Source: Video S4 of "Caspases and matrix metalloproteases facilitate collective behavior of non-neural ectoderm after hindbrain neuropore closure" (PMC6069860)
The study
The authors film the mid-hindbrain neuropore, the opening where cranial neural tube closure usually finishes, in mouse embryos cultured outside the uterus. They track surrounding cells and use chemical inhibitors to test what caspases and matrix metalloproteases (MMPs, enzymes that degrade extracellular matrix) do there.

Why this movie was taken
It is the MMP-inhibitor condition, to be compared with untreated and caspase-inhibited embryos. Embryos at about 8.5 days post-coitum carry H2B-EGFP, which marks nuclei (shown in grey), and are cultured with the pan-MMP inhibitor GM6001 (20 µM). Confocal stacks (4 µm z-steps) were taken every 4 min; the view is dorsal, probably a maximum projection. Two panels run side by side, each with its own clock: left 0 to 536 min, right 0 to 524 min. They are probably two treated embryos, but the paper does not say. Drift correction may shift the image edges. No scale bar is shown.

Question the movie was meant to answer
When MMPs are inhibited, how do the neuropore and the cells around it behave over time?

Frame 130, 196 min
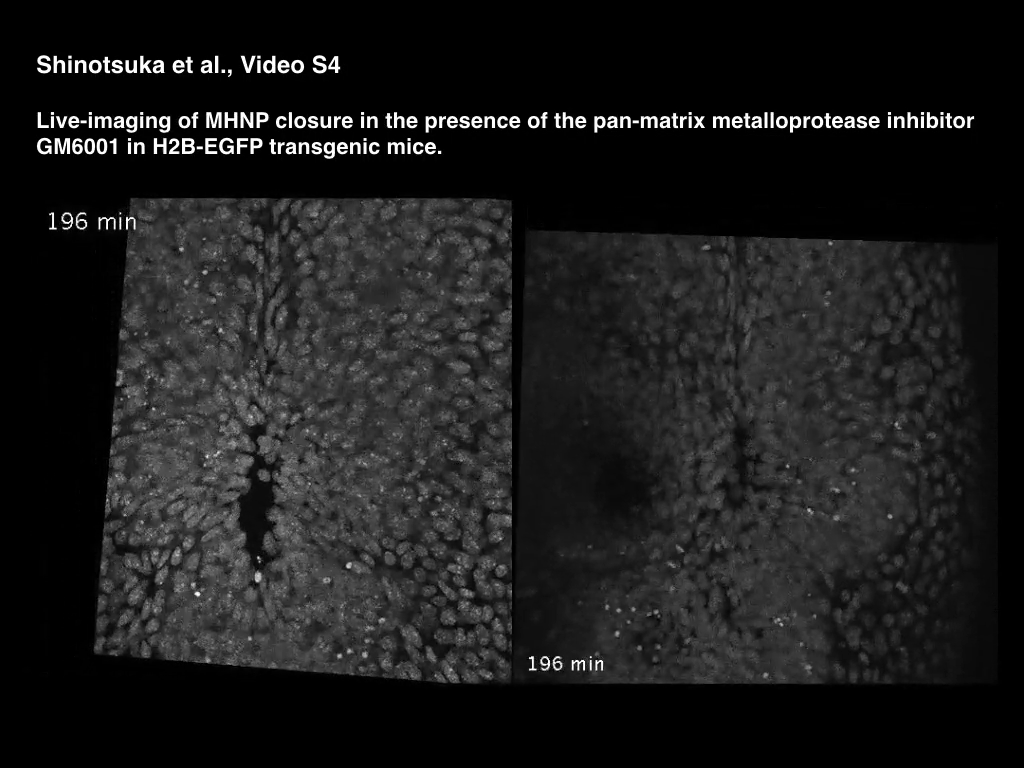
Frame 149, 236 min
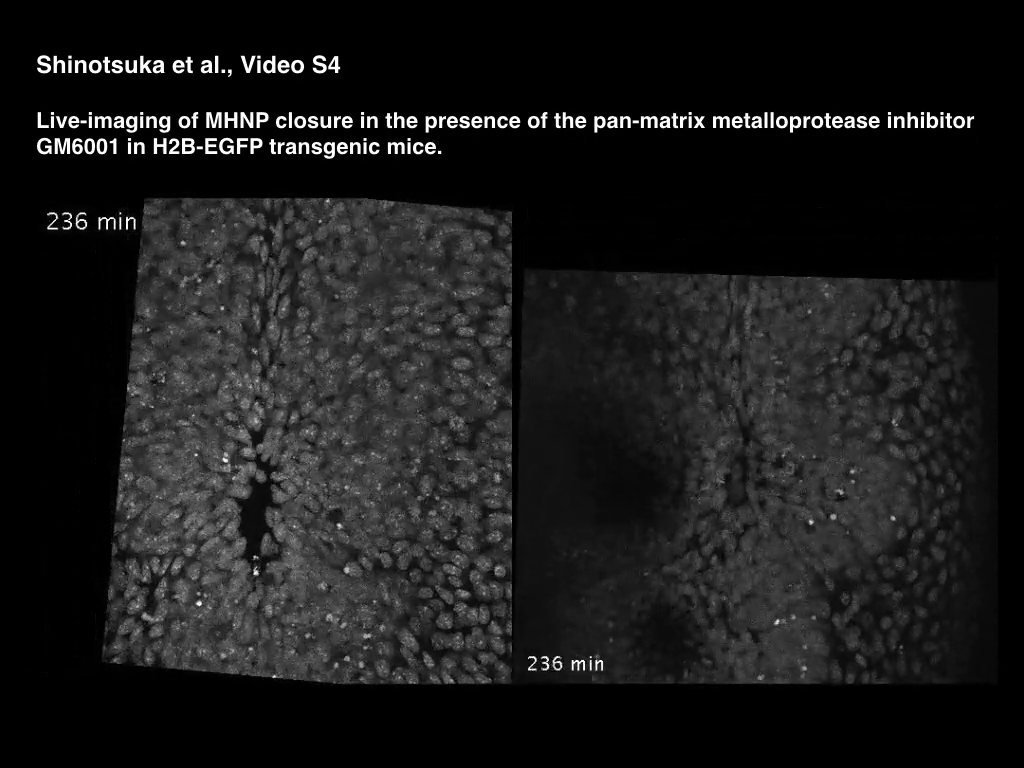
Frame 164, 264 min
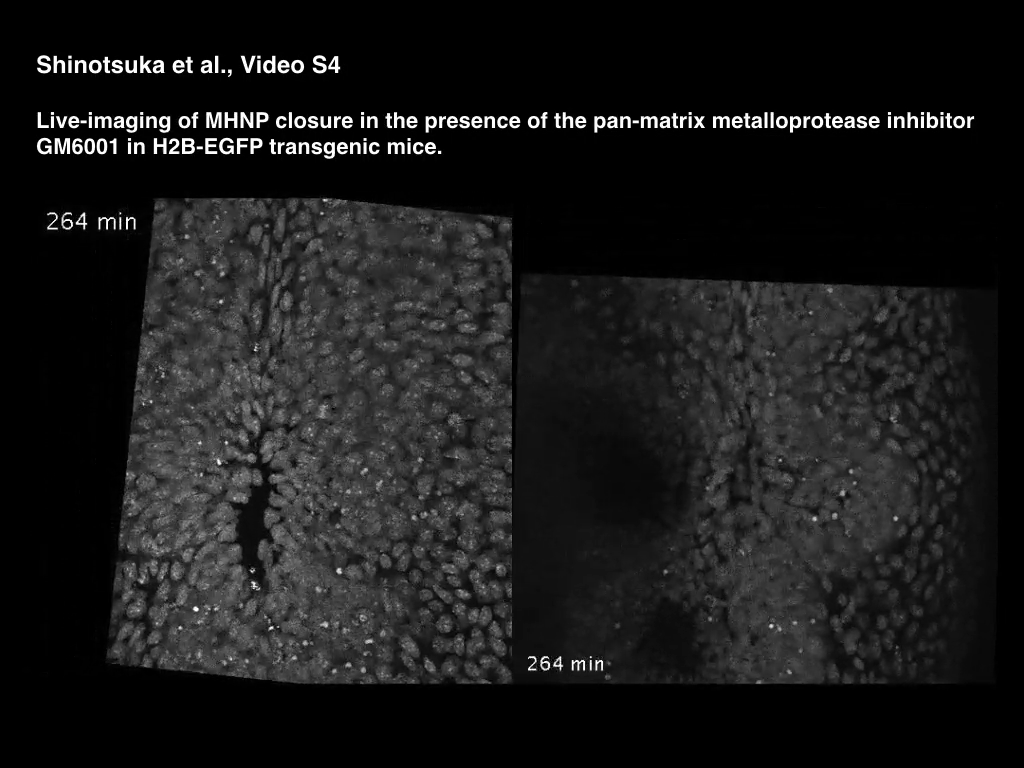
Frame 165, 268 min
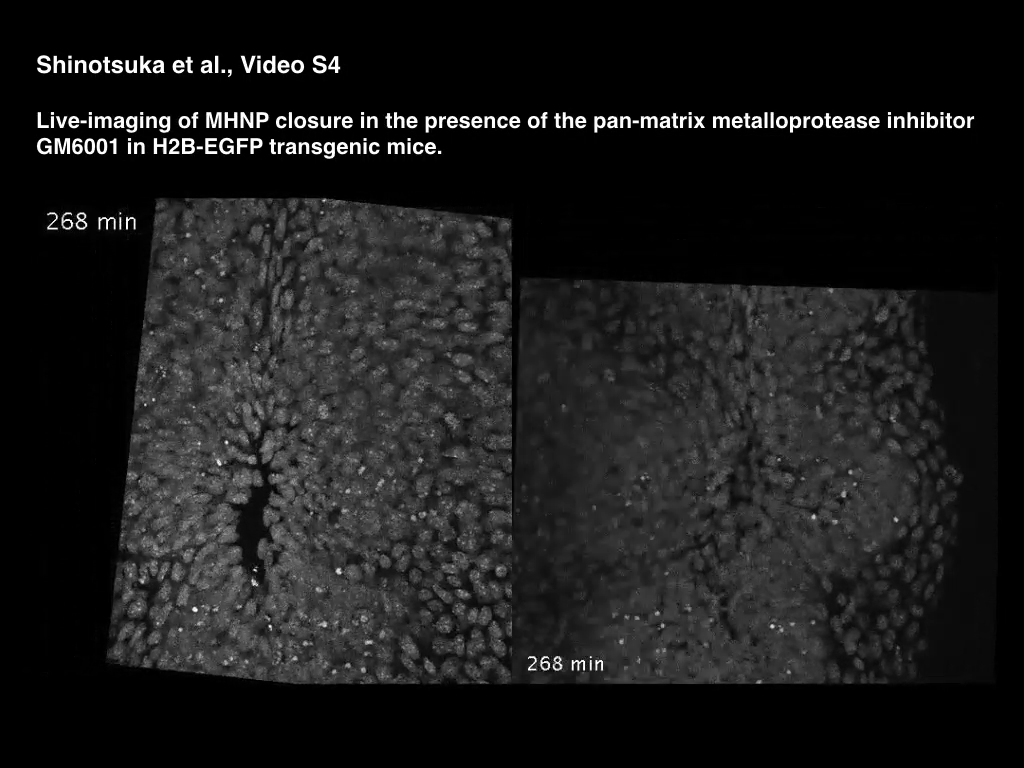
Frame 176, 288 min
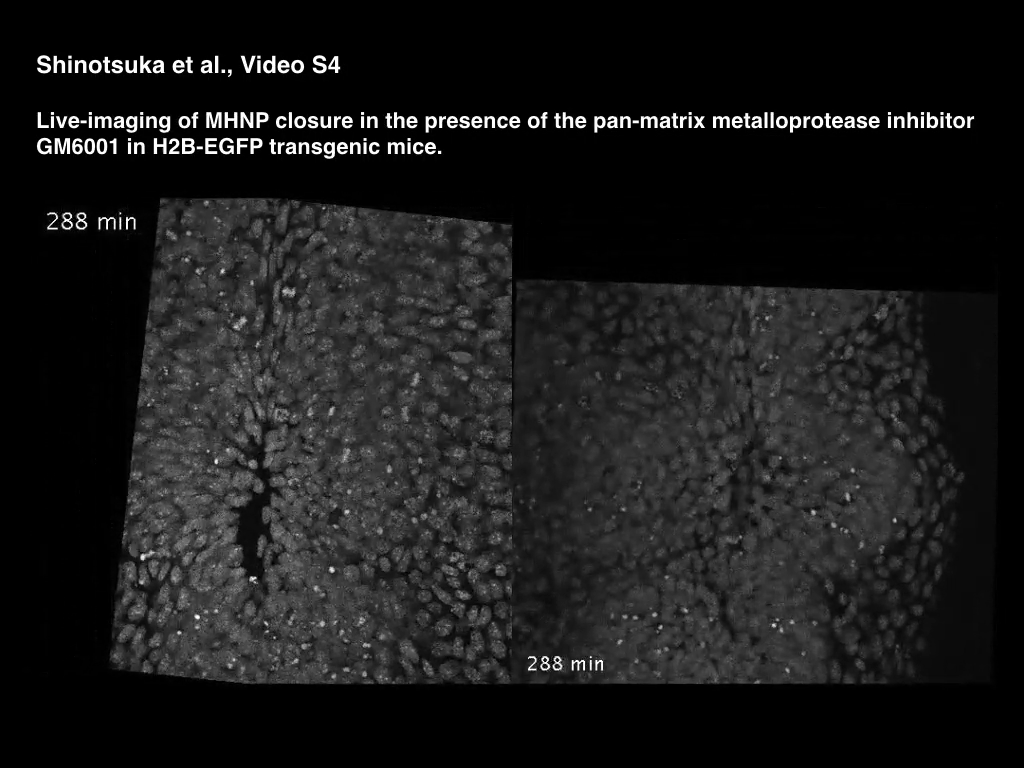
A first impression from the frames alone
Closure is two-phase: fast fold convergence, then an abrupt stall with a small opening left to the end. Seen: the opening loses most of its area by about 168 min, then slows sharply although its rims are only a few nuclei apart, and is still open at 536 min. Prior notes put the untreated Video S2 gaps at about 2-8% of starting area by 180 min, while this one plateaus near 13-14%. Inference: bringing the folds together and finishing or stabilising the seal may differ in their need for MMP or ADAM activity. The right embryo does not show the delay clearly, so this is one strong case.

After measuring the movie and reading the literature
Drugged embryo's brain opening stops just before closing
In one of two mouse embryos given a metalloprotease blocker, the last opening in the forming brain narrowed at an ordinary pace for about two and a half hours, then shrank about six times more slowly and was still open at nine hours, whereas all three untreated embryos closed; whether the drug caused this is untested.

The last opening of the mouse head neural tube normally narrows until nuclei from both rims fill the midline. In the left GM6001 embryo the beginning looks ordinary: from about 8650 to 1650 um2 in two hours, 1.37 % per minute, within the three untreated embryos (1.02-2.56 %). From about 148 min the rate drops to 0.23 % per minute and the widest part stays about 13-18 um. At 536 min about 370 um2, 4% of the start, is still empty of nuclei and as dark as background. It is a six-fold slowing rather than a stop, and the level is 9-11% for hours, not 13-14%.

The count is small: 1 of 2 GM6001 embryos stalls; 0 of 3 untreated and 0 of 2 caspase-inhibited embryos do. The other GM6001 embryo, starting five times smaller, closes by about 180 min. One untreated embryo also pauses near 20 um width, then shuts. There is no vehicle movie and stages are not matched.

Does the opening stay because the sides stop coming in? Flank movement does fall from about 8 um/h to about zero at 160-200 min, recovers partly to 3-6 um/h, then reverses. But this cannot be the whole reason. In one untreated and one caspase-inhibited embryo the flanks were standing still or separating while the last opening shut. So in those two the end of closure did not need flank convergence; a process at the rim probably did it. That supports half of the first reader's idea, that bringing the folds together and finishing are separable. The other half, that finishing needs MMP or ADAM activity, is untested, and the second GM6001 embryo argues against a strict need: it started at about the width where the first one stalled and still closed. Poor health is a serious rival, since the stalled embryo has the most bright debris, as is natural variation: 9 of 64 fixed untreated embryos with 17 or more somites were still open (Fig. 3a).

The paper pictures the stalled embryo in Fig. 4a, with the hole visible at 488 min, but never says it stayed open. It defines closure by tightest cell gathering, and its cross-sections pass through the rostral end, not the residual hole. So one GM6001 embryo shown for movement 'after closure' was not visibly closed. Nuclear label alone cannot exclude a thin cell sheet over the hole. Raw cross-sections through it, and gap curves for all GM6001 embryos against vehicle, would decide. Delayed or failed late closure and rim-driven closure are known; the measured slowing under this inhibitor is what is left.

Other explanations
1) Convergence simply ended too early (deadline model). For: flank approach falls to zero as the stall begins and later reverses. Against: C3 and Z2 closed after their flank approach had gone to zero or below; the left embryo's approach partly recovered at 200-240 min without closing. About 20% as sole cause (70% in my first draft).
2) Embryo health or phototoxicity. For: the left embryo has most bright debris, 34 per 1e5 um2 at the start (others about 5-26) and over 200 late (others up to about 100). Against: stall begins before the steep rise; the measure depends on movie resolution and brightness. About 30% as main cause; it could act through either mechanism.
3) Ordinary variation. For: C3 pauses at a similar width; in fixed untreated embryos 9 of 64 at 17 or more somites still have an open neuropore (3+3+2+1, Fig. 3a). Against: the left embryo stays open over 6 h after slowing. About 25%.
4) Imaging: an unlabelled sheet over the hole, or a closing layer outside the stack. Against: background floor, no area change at frame 177. Not excluded. About 10%.
These overlap, so they need not add to one.

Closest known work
PMC6069860 (source, opened): same embryo, open hole pictured in Fig. 4a; stall not stated or measured.
PMC3742426 (opened, passages), nearest on failed late closure: apoptosis inhibition delays cranial closure, and a developmental deadline leaves late openings open or reopens them. Differs: caspase, not MMP inhibition.
PMC8126771 (opened, passages), nearest on kinetics: the hindbrain neuropore closes by purse string plus crawling at near-constant shortening. Same: rim cells do the closing. Differs: no protease inhibitor in the passages read.
PMC4846376 (abstract only): Rac1-dependent surface ectoderm protrusions are needed to complete spinal closure; a late-step defect, other gene and region.
PMC7008250 (abstract only): integrin anchorage to fibronectin drives spinal zippering; no MMP test in the abstract.
PMC3241721: not in the open collection.
LEFT AS NEW: the measured slowing and residual opening in one GM6001 embryo. The searches returned no other paper on neuropore closure under an MMP inhibitor; that is not proof of absence.

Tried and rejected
My first explanation, halted flank convergence as sufficient cause: rejected after checks, because C3 and Z2 close without it. Frame-177 jump as cause: rejected. Threshold choice: rejected. Large starting size: rejected, C2 and C3 start larger and close. Single exponential mistaken for a plateau: rejected. S1 areas: unusable, shadows picked up. Flow in the right GM6001 embryo: not interpreted (shadow, jump near 264 min). C3 far-band flow at 200-240 min: missing. Checks failed with errors and a check returned nothing; replaced by checks. In utero closure of this embryo, vehicle and late-drug tests: not possible here.

